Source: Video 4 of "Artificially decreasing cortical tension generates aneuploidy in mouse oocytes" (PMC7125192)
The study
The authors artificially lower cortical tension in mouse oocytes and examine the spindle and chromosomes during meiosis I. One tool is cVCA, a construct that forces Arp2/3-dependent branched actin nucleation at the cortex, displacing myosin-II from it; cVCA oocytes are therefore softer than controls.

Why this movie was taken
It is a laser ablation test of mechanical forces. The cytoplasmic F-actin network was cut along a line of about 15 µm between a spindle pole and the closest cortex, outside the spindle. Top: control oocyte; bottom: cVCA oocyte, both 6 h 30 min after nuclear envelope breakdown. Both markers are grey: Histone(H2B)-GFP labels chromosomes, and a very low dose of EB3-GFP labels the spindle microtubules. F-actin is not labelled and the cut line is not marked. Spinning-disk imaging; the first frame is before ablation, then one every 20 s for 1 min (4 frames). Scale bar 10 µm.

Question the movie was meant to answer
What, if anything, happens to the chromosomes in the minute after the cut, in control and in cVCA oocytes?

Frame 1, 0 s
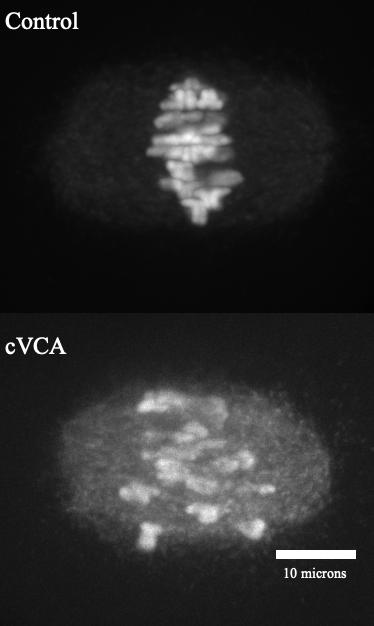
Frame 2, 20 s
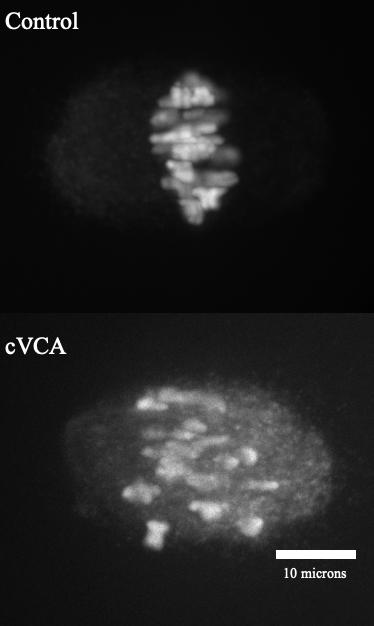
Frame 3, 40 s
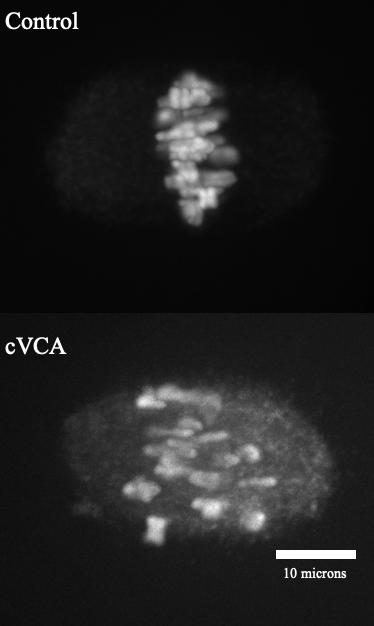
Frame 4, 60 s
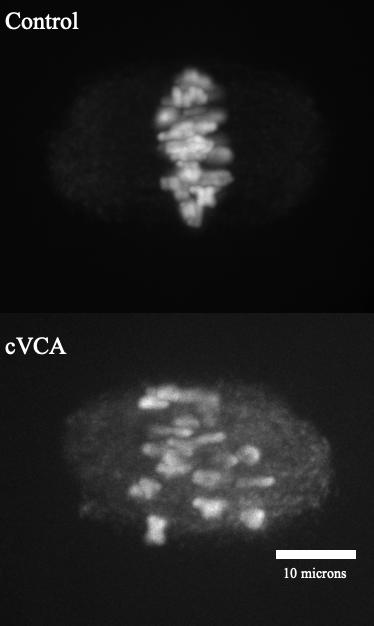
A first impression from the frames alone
The scattered cVCA bivalents stay scattered after the cut. Seen: the spread goes only from about 19.5 to 18 µm, no plate forms, and no large recoil occurs in either direction. Inference: if a pull through the cut part of the cytoplasmic network were actively holding these bivalents off the equator, a clear inward snap would be expected. Its absence argues that misalignment is kept by something else, such as poor or wrong microtubule attachment, crowding or obstruction around the spindle, or actin elsewhere. One local cut and one minute limit this.

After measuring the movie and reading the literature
Scattered chromosomes stay scattered after an actin cut
In one softened mouse egg cell the badly lined-up chromosomes hardly move in the minute after a laser cut beside the spindle, a result the paper already plots in 10 cells and attributes to something other than a pull through the cut part.

A mouse oocyte softened by cVCA carries its chromosomes scattered along the meiosis I spindle instead of in a plate. If a pull through the cytoplasmic actin between spindle pole and cortex held them there, cutting that actin might let them move inward.

What is untested comes first. This movie has no actin label, no sham cut and no second cut cVCA cell, and it covers one plane for one minute. It cannot identify what keeps the chromosomes misaligned.

What is seen: in 1 of 1 cut cVCA oocyte the spread goes from 19.4 to 18.0 µm and no plate forms. The measure works, because the cut control narrows from 11.9 to 9.2 µm. Tracking agrees: the control contracts 12-17% in a minute and the cVCA oocyte about 5%. That 5% is probably real, as its interval excludes zero with 20 landmarks, though it did not with 10. But an uncut cVCA oocyte contracts 3-4% over the same number of frames, so the cut need not be the cause; that comparison is one cell, with an uncertain frame interval. One-sided bleaching of the half-spindle, left in cVCA and right in the control, suggests the laser hit, without showing that actin was severed.

The first reader's observation is therefore confirmed, numbers included. The interpretation is partly supported. Its conclusion, that something other than a pull through the cut region maintains misalignment, agrees with separate tests in the paper. Cytochalasin D does not narrow cVCA plates. Oocytes without formin 2, which lack the network, align normally. Inhibiting myosin-II activation with ML-7 restores near-control width. The authors propose that myosin-II released from the cortex obstructs chromosome capture; the steric step is their inference. The reader's own logic is weaker: even control chromosomes creep rather than snap, one side was cut, and bivalents held by microtubules need not move when an outside force ends. Attachment, crowding and other actin are not separated here, and cytochalasin D speaks against other actin.

Little is new. The text says cVCA chromosomes remain scattered with stable width after the cut. Supplementary Fig 4B shows this very oocyte, 4D plots ten such cells, and the figure title states the conclusion. This cell narrows somewhat more than the plotted mean. Starfish work proposes a comparable steric block by actin patches.

What remains is a shift of about 0.5 µm in two cut-side landmarks, which spontaneous movement could explain. More cut and sham-cut cVCA cells, in 3D with labelled actin, would settle it.

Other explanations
1. Cut failed or was partial in this cVCA oocyte (about 10%). For: severing not visible. Against: one-sided bleaching as in the control; 10 oocytes with the same mean result. 
2. A pull does hold them but one cut and one minute hide the release (about 15%). For: -5% strain whose interval excludes zero, and inward-moving cut-side landmarks. Against: the uncut cVCA oocyte contracts alike (n = 1, and the frame interval of the decoded file is uncertain, since 28 frames do not match 20 s for 20 min); cytochalasin D leaves plates wide. 
3. Poor or wrong microtubule attachment, which overlaps with the best explanation (about 30% as a contributor). For: larger MSD slope (60 chromosomes in 12 cVCA oocytes) and shorter major-satellite distances (186 in 15) in Fig 3. Against: spindle length and microtubule growth normal; attachment type not measured. 
4. Artefact (under 5%): drift, rotation and bleaching are present but cannot produce a 19 µm scatter, and the same measures see the control shrink.

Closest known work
PMC7125192 (opened), nearest: same oocyte, same result, same conclusion, plus a proposed cause. Nothing substantial is left as new. 
PMC6080919 (opened, passages): starfish oocytes, Arp2/3 actin patches proposed to block kinetochore-microtubule attachment sterically; obstruction rather than pulling, but actin not myosin, another species. 
PMC8077531 (opened, passages): mouse oocytes lacking myosin-X align normally; same bounding-box method, no softening, no cut found in the passages read. It summarises the source as weakened force transmission altering alignment, looser than the source's own statement. 
PMC4725770, PMC8987233, PMC10807755, PMC5684144: listings only, not opened.

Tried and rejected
Thresholds 0.2 and 0.3 rejected: they include spindle haze and a detached spot at 60 s, giving 30.5 µm. Two scripts stopped on coding errors, a check before any measurement and a check after the control values. The first claim that the cVCA strain interval includes zero (10 hand-picked landmarks) is replaced by 20 automatic landmarks where it does not. Template sizes and direct versus sequential tracking agree. Half-spindle dimming as microtubule loss rejected: the authors report bleaching. Duplicate frames rejected.

